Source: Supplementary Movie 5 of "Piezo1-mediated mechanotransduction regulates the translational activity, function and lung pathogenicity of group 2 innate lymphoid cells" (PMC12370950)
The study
The authors culture ILC2s, a type of immune cell, enriched from the lungs of mice given IL-33, and test whether the mechanosensitive channel Piezo1 works in them and what it does. Yoda1 is a chemical agonist of Piezo1.

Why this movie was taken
It is one of a set of four recordings at different Yoda1 doses (0, 1, 5 and 25 µM); this one is 5 µM. Cells are loaded with the calcium dye CAL-520 AM (brighter when intracellular calcium rises) and sit in a chamber coated with poly-L-lysine. Confocal imaging, 488 nm excitation, 500-550 nm detection. One panel; intensity is shown in false colour, with a printed scale from 0 (purple/blue) through green to 4095 (red). About 1 frame per second by the methods, 121 frames; no clock is printed, and the moment Yoda1 is added is not stated. Scale bar 100 µm.

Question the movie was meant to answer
Does the calcium signal in these cells change during the recording with 5 µM Yoda1, and if so when, and in how many cells?

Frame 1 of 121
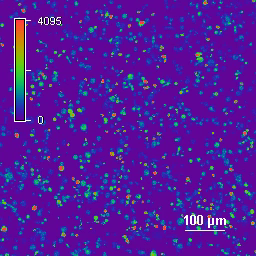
These ILC2s are small, round lymphocytes that in the lung sense alarmins such as IL-33 and answer by releasing type 2 cytokines. At rest, a cell of this type holds cytosolic calcium near 100 nM, about ten-thousandfold below the outside, by pumping it out across the plasma membrane and into the ER. Piezo1 is a plasma-membrane cation channel opened by membrane tension. Yoda1 favours its open state without an added mechanical push, so functional Piezo1 should let calcium run down this gradient and brighten CAL-520, and store release or store-operated entry could add to the rise. In lymphocytes, sustained calcium can drive NFAT and cytokine genes.

Most of the hundreds of cells here, scattered singly or in small clumps on the poly-L-lysine, give signal in the lower part of the scale, consistent with low resting calcium. A minority are near the top, some only small specks. These are probably cells already high in calcium, dying cells or dye-rich debris, though adhesion to the coating might also stimulate some. Because CAL-520 is a single-wavelength dye, uneven loading and focus also spread the brightness, so each cell's change over time will tell more than its starting level. One frame cannot show whether Yoda1 has already arrived, so I treat this as a provisional baseline.

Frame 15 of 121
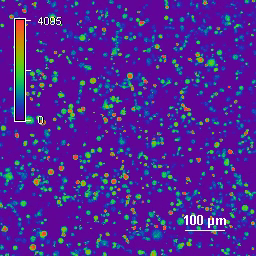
Many ILC2s have begun raising their cytosolic calcium, and they do so nearly together. CAL-520 stays flat in most cells for about the first ten seconds, which supports reading the opening frame as a true baseline. Between frames 10 and 13 scattered cells start to brighten, and by frame 15 many across the field have climbed from low to middle values, some to the top of the scale. Others stay low, perhaps with less channel, dye or agonist so far.

Such a shared, seconds-fast onset suggests Yoda1 arrived around frames 10 to 13 and opened Piezo1, probably with store release or store-operated entry adding to the influx. Some cells also vanish from or appear at new positions in this window, as if added fluid moved loosely attached cells. Its shear could in principle open Piezo1, but in the companion 0 µM recording a similar disturbance at about frames 8 to 11 shifts cells without a general calcium rise, so shear alone is an unlikely cause. Shifts in position or focus mimic some brightening here, yet cells that stayed in place brightened too, so movement alone cannot explain the rise.

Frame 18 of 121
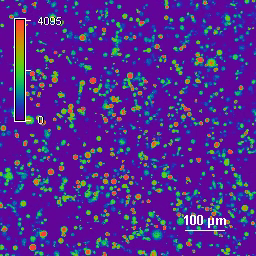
The ILC2s are still gaining calcium, so entry and any store release are outpacing the pumps that clear it. Over about three seconds, many cells that hold their position climb from middle CAL-520 values to high ones, some reaching the top of the scale. A few jump within one frame, while others rise stepwise over two or three, and I see no clear general fall yet. Since most cells now stay put, displacement explains this phase less well than it did the onset.

In transfected cells, Piezo1 opened by force alone inactivates with a time constant near 16 ms; Yoda1 slows this and sensitizes the channel to tension, but opens it only weakly when no force is applied (PMC4456433). A small, prolonged opening, perhaps helped by the tension of cells stuck to the coating, would fit the continued climb, probably with store-operated entry helping. Responders are scattered with no obvious travelling front, suggesting that each cell answers the bath agonist itself. Some cells remain dim, so the response is uneven, and those at the scale maximum may hide further increases.

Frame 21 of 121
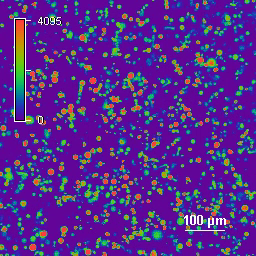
The ILC2s keep accumulating calcium, so entry still exceeds clearance roughly ten seconds after the onset. Many cells that stay in place gain CAL-520 signal in small steps from frame to frame. Cells at middle values move into the upper range, several high ones reach the top of the scale, and some dim cells come up to middle values. I see no general return toward baseline, so this is not yet a brief, synchronous spike.

The gradual climb could mean that Yoda1, which is lipophilic and poorly soluble, is still mixing through the bath and partitioning into membranes, recruiting more Piezo1. Store-operated entry building up behind any store release would look similar, and this movie cannot separate them. Within clumps, some cells reach the maximum while neighbours stay lower, which probably reflects differences in channel number, dye loading or focus. With more cells at the scale limit, the display increasingly underestimates the strongest responses.

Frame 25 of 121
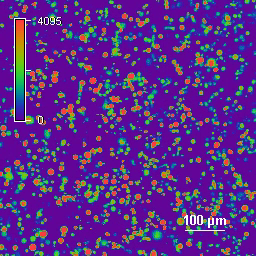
The ILC2s are still moving toward a higher calcium level, with influx ahead of removal some 12 to 15 seconds after the onset. The gain is now mostly gradual: over these four seconds, many stationary cells at middle CAL-520 values step into the upper range, and more reach the top. One large round cell beside the scale bar shows this clearly, rising smoothly from middle to high. I see no consistent fall in the cells I can follow.

This graded rise suggests a persistent entry pathway, as expected if Yoda1 holds Piezo1 partly open, rather than a single burst of store release. Lymphocyte calcium oscillations often take tens of seconds or longer, so this interval cannot exclude them. In T cells, plasma-membrane calcium pumps speed up with a delay after calcium rises, and a similar lag here could let calcium build before a plateau or decline. The persistently dim cells show that the response remains uneven.

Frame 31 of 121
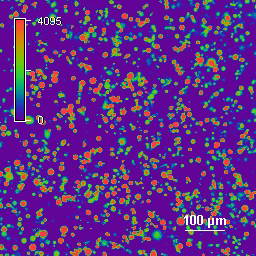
The ILC2s are still adding calcium, but the population now gains it only about half as fast as in the previous few seconds, so influx and removal are probably coming closer to balance. Somewhat more than half of the cells that can be followed keep nearly the same CAL-520 level over these six seconds, while well over a third still climb. The large round cell beside the scale bar reaches the top by about frame 27, and several isolated cells to its upper left go from middle to high values. I see no general decline.

These continuing risers sit among cells that have already levelled off, so differences in each cell's channel number, agonist uptake or pump capacity probably set the pace. In other lymphocytes, potassium channels keep the membrane negative and sustain calcium entry. Something similar could help here, although Yoda1 itself partly blocks one of them, Kv1.3, at micromolar doses (PMC13688990). The slowing is partly uncertain, because cells at the display limit cannot show further gains. A few clumps also change arrangement, so apparent brightening there is less reliable.

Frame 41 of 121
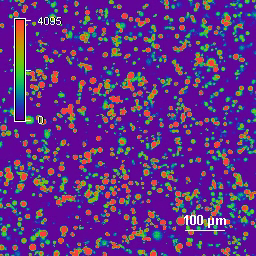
The ILC2s reach a plateau about 30 seconds after the onset, with entry and removal now close to balanced. Most cells that stay in place keep nearly the same CAL-520 level over these ten seconds, the population gain becomes very small and stops by about frames 36 to 41, and I see no population-wide return toward baseline. Cells at the display limit could be rising or falling slightly unseen.

About a quarter of the cells that can be followed still climb, including one in a clump near the left edge that goes from high to the top of the scale, and some in the central clumps that move from middle to high; about one in ten already slips. Some clumps also shift, so part of this could be cells settling or changing focus.

A brief store release alone would probably be waning by now, so the plateau favours continuing entry balanced by pumping, through Yoda1-modified Piezo1, store-operated channels or both. Removing external calcium would test for entry, and Piezo1 loss would test the channel's role. Persistently dim cells show that the response remains uneven.

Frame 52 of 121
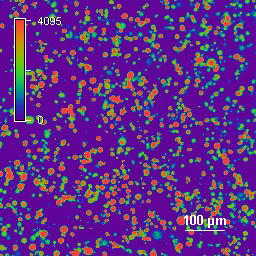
The ILC2s still hold most of their raised calcium about 40 seconds after the onset, but the balance may be starting to tip toward removal in some of them. Most stationary cells keep their CAL-520 level over these eleven seconds, including the large round cell beside the scale bar, which stays at the top. A minority slip slightly: a few isolated cells toward the lower left and some in the clump next to the intensity scale go from the maximum to just below it. A few others, such as an elongated clump near the centre, gain a little.

The small declines could reflect faster plasma-membrane pumping or partial channel inactivation. A slight focus change would look similar, and some clumps still shift. Bleaching is a weaker explanation, because typical cells in the companion 0 µM recording stay flat for the full two minutes. I see no synchronized oscillation or collapse to baseline, so continued entry remains the likeliest support for the plateau. Cells pinned at the display limit could hide an early decline.

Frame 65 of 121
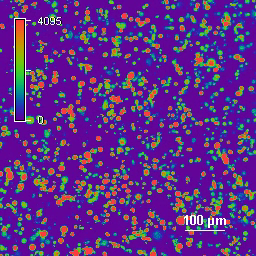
The ILC2s remain well above their starting calcium level about 50 seconds after the onset, while a slow decline spreads to more cells, so removal now probably slightly exceeds entry in some of them. Most stationary cells, including the large round one beside the scale bar, keep their CAL-520 level. Several others slip gradually: cells near the left and right edges fall from the maximum to just below it, and one isolated cell right of centre fades from middle to low. I see few new risers and no synchronized drop.

This staggered loss would fit faster calcium pumping or partial channel inactivation, with each cell on its own timing. The faded isolated cell may instead be leaving focus or losing dye through a damaged membrane. Sustained signal in most cells still favours continuing entry, although those at the display limit may conceal a wider decline.

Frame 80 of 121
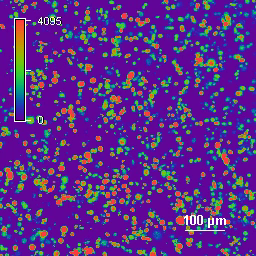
The ILC2s are slowly losing some of the calcium they gained, but 65 to 70 seconds after the onset most remain well above baseline. Removal therefore seems to exceed entry only slightly, and in more cells than before: about a third of the cells that can be followed now fall. A compact central clump goes from almost uniformly maximal CAL-520 signal to only partly so, and many isolated cells slip from the top of the scale to just below it. The large round cell beside the scale bar stays at the limit, and I see no oscillation or second wave of responders.

The shallow fall suggests that entry persists while pumping gains ground, perhaps as Piezo1 activity or store-operated entry weakens. The steady 0 µM recording makes bleaching an unlikely main cause. A few isolated cells also change from round to oblong as they dim. They could be reshaping or settling on the coating, or separating from a partner, so shape or focus may add to the fading in those cells. Some clumps still rearrange, including one at upper left that looks brighter, so isolated cells that keep their outline are the better guide.

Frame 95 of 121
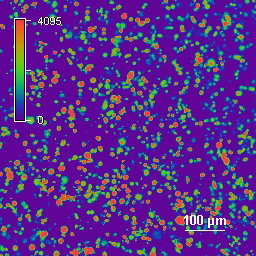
The ILC2s continue the same shallow loss of calcium, with removal only slightly ahead of entry about 80 to 85 seconds after the onset. The central clump loses more of its maximal CAL-520 signal, and several stationary cells, including an isolated one above and to the left of that clump, slip from the top of the scale to just below it. These changes build gradually, with no sudden step. Most cells remain well above baseline, the large round cell beside the scale bar is still at the limit, and I see no clear new responders or oscillations.

Cells that lost all their entry would probably clear calcium faster than this, so a reduced but continuing influx through Piezo1, store-operated channels or both remains likely. Slower pumping could also prolong the signal. The fade is probably a real fall in calcium in most cells, yet it is not firm evidence that Piezo1 is inactivating, since faster pumping or weaker store-operated entry would look the same. The few cells that had become oblong lengthen further, and some now look like dumbbells, which makes their dimming harder to read as calcium alone.

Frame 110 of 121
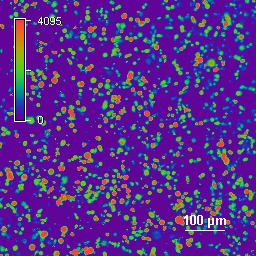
The ILC2s are still drifting down from their calcium plateau, yet nearly 100 seconds after the onset most remain well above baseline. Removal is probably only slightly ahead of a continuing influx. Several stationary cells lose CAL-520 signal gradually: one to the right of the large central-left cell slips from near the top to upper-middle values, and a clump above the scale bar loses much of its maximal area. Some cells already below the display limit fade too, so the decline is not confined to the brightest. The large round cell beside the scale bar stays at the limit, and I see no new wave of responders.

CAL-520 has a dissociation constant of roughly 300 nM, so where calcium is far above that the dye may be near saturation and could understate a larger calcium fall. In other lymphocytes, elevation lasting minutes favours NFAT entering the nucleus, although in one T cell line a single round of calcium elevation was not enough for NFAT activity (PMC9942117). This movie does not show what follows here.

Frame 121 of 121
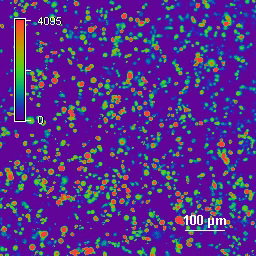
The ILC2s end the recording still holding much of the calcium they gained, nearly two minutes after the onset, with removal at most slightly ahead of entry. Most stationary cells barely change over these eleven seconds. The fade continues in a few places: the clump at the left edge and the elongated one toward the lower right lose part of their maximal CAL-520 area. The large round cell beside the scale bar stays at the limit, and I see no new responders or oscillations.

Across the movie, calcium rises in about four of every five initially dim cells that can be followed, from about frames 10 to 13, climbs for some 25 seconds, holds a plateau from about frames 36 to 50, then sags slowly; the typical responder keeps roughly 60% of its displayed rise. Such persistence fits Yoda1 keeping functional Piezo1 active, probably with store-operated entry. The companion 0 µM recording shows no comparable rise and almost no fade, which argues against fluid shear and bleaching as the main causes. Assigning the response to Piezo1 still needs a test in cells that lack the channel.

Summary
ILC2s keep resting cytosolic calcium low by pumping it out of the cell and into the ER. Opening a plasma-membrane cation channel such as Piezo1 lets calcium run down its gradient, and store release or store-operated channels can add to the rise. In this movie most cells begin with low CAL-520 signal. At about 10 to 13 s many brighten nearly together, while some loosely held cells shift, suggesting that Yoda1-containing fluid arrived then. Calcium climbs for roughly 25 s, with each cell on its own schedule and no travelling front, and holds a plateau from about 36 to 50 s. After that a slow, staggered decline spreads, yet at 120 s the typical responder still shows roughly 60% of its displayed rise. This persistence suggests continuing entry, nearly balanced by pumping. Prolonged Piezo1 opening by Yoda1 probably contributes, but the movie does not separate it from other entry routes. The companion 0 µM recording stays flat, so bleaching can explain little of the late fade.

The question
Yes, the calcium signal changes. It is low from frames 1 to 9, starts rising at frames 10 to 13, is widespread by frames 15 to 21, is highest around frames 36 to 50, and is partly reduced but still raised at frames 80 to 121. Of about 300 initially dim cells that could be followed throughout, about 83% brightened clearly, while some stay dim. That covers only about half of the spots visible at the start: cells move, clumps overlap, some start bright, and the display saturates, so the fraction is approximate. In the 0 µM recording a similar fluid disturbance moves cells, but only about 2% pass the same test; at 1 µM most cells rise too, but more slowly. These comparisons point to Yoda1 rather than shear as the cause. In the companion 5 µM recording with BAPTA there is no rise, as expected if the signal reports calcium, although no fluid disturbance marks the addition there. The addition time is unstated and Piezo1 itself is untested here; that needs cells lacking the channel.

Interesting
First, neighbouring cells differ in both rise and delay: some reach the top within seconds, while others climb until 30 to 40 s or stay dim. This could reflect Piezo1 number, membrane tension or activation state, but also dye loading and focus. I am confident of the variation, not its cause. Ratiometric imaging followed by Piezo1 staining of the same cells would test it.

Second, large cells diverge. The one beside the scale bar stays at the limit to the end, while a large, diffuse one to its lower left loses about two thirds of its rise by 80 s and then holds. They could differ in pumping, identity or membrane integrity, or the second may be out of focus. A few small isolated cells also turn from round to oblong or dumbbell-shaped as they dim, from about 65 s. That could be reshaping, adhesion or a pair separating, and it is not clearly more common than at 0 µM. My confidence in any cause is low; viability and ILC2 markers with sharper images would help.

Third, I see no synchronized oscillations, only a shallow decline. Steady entry could favour NFAT activation. I am moderately sure of the pattern, not the consequence. Longer, unsaturated recordings with calcium removal, store-operated channel blockers and NFAT imaging would test this.

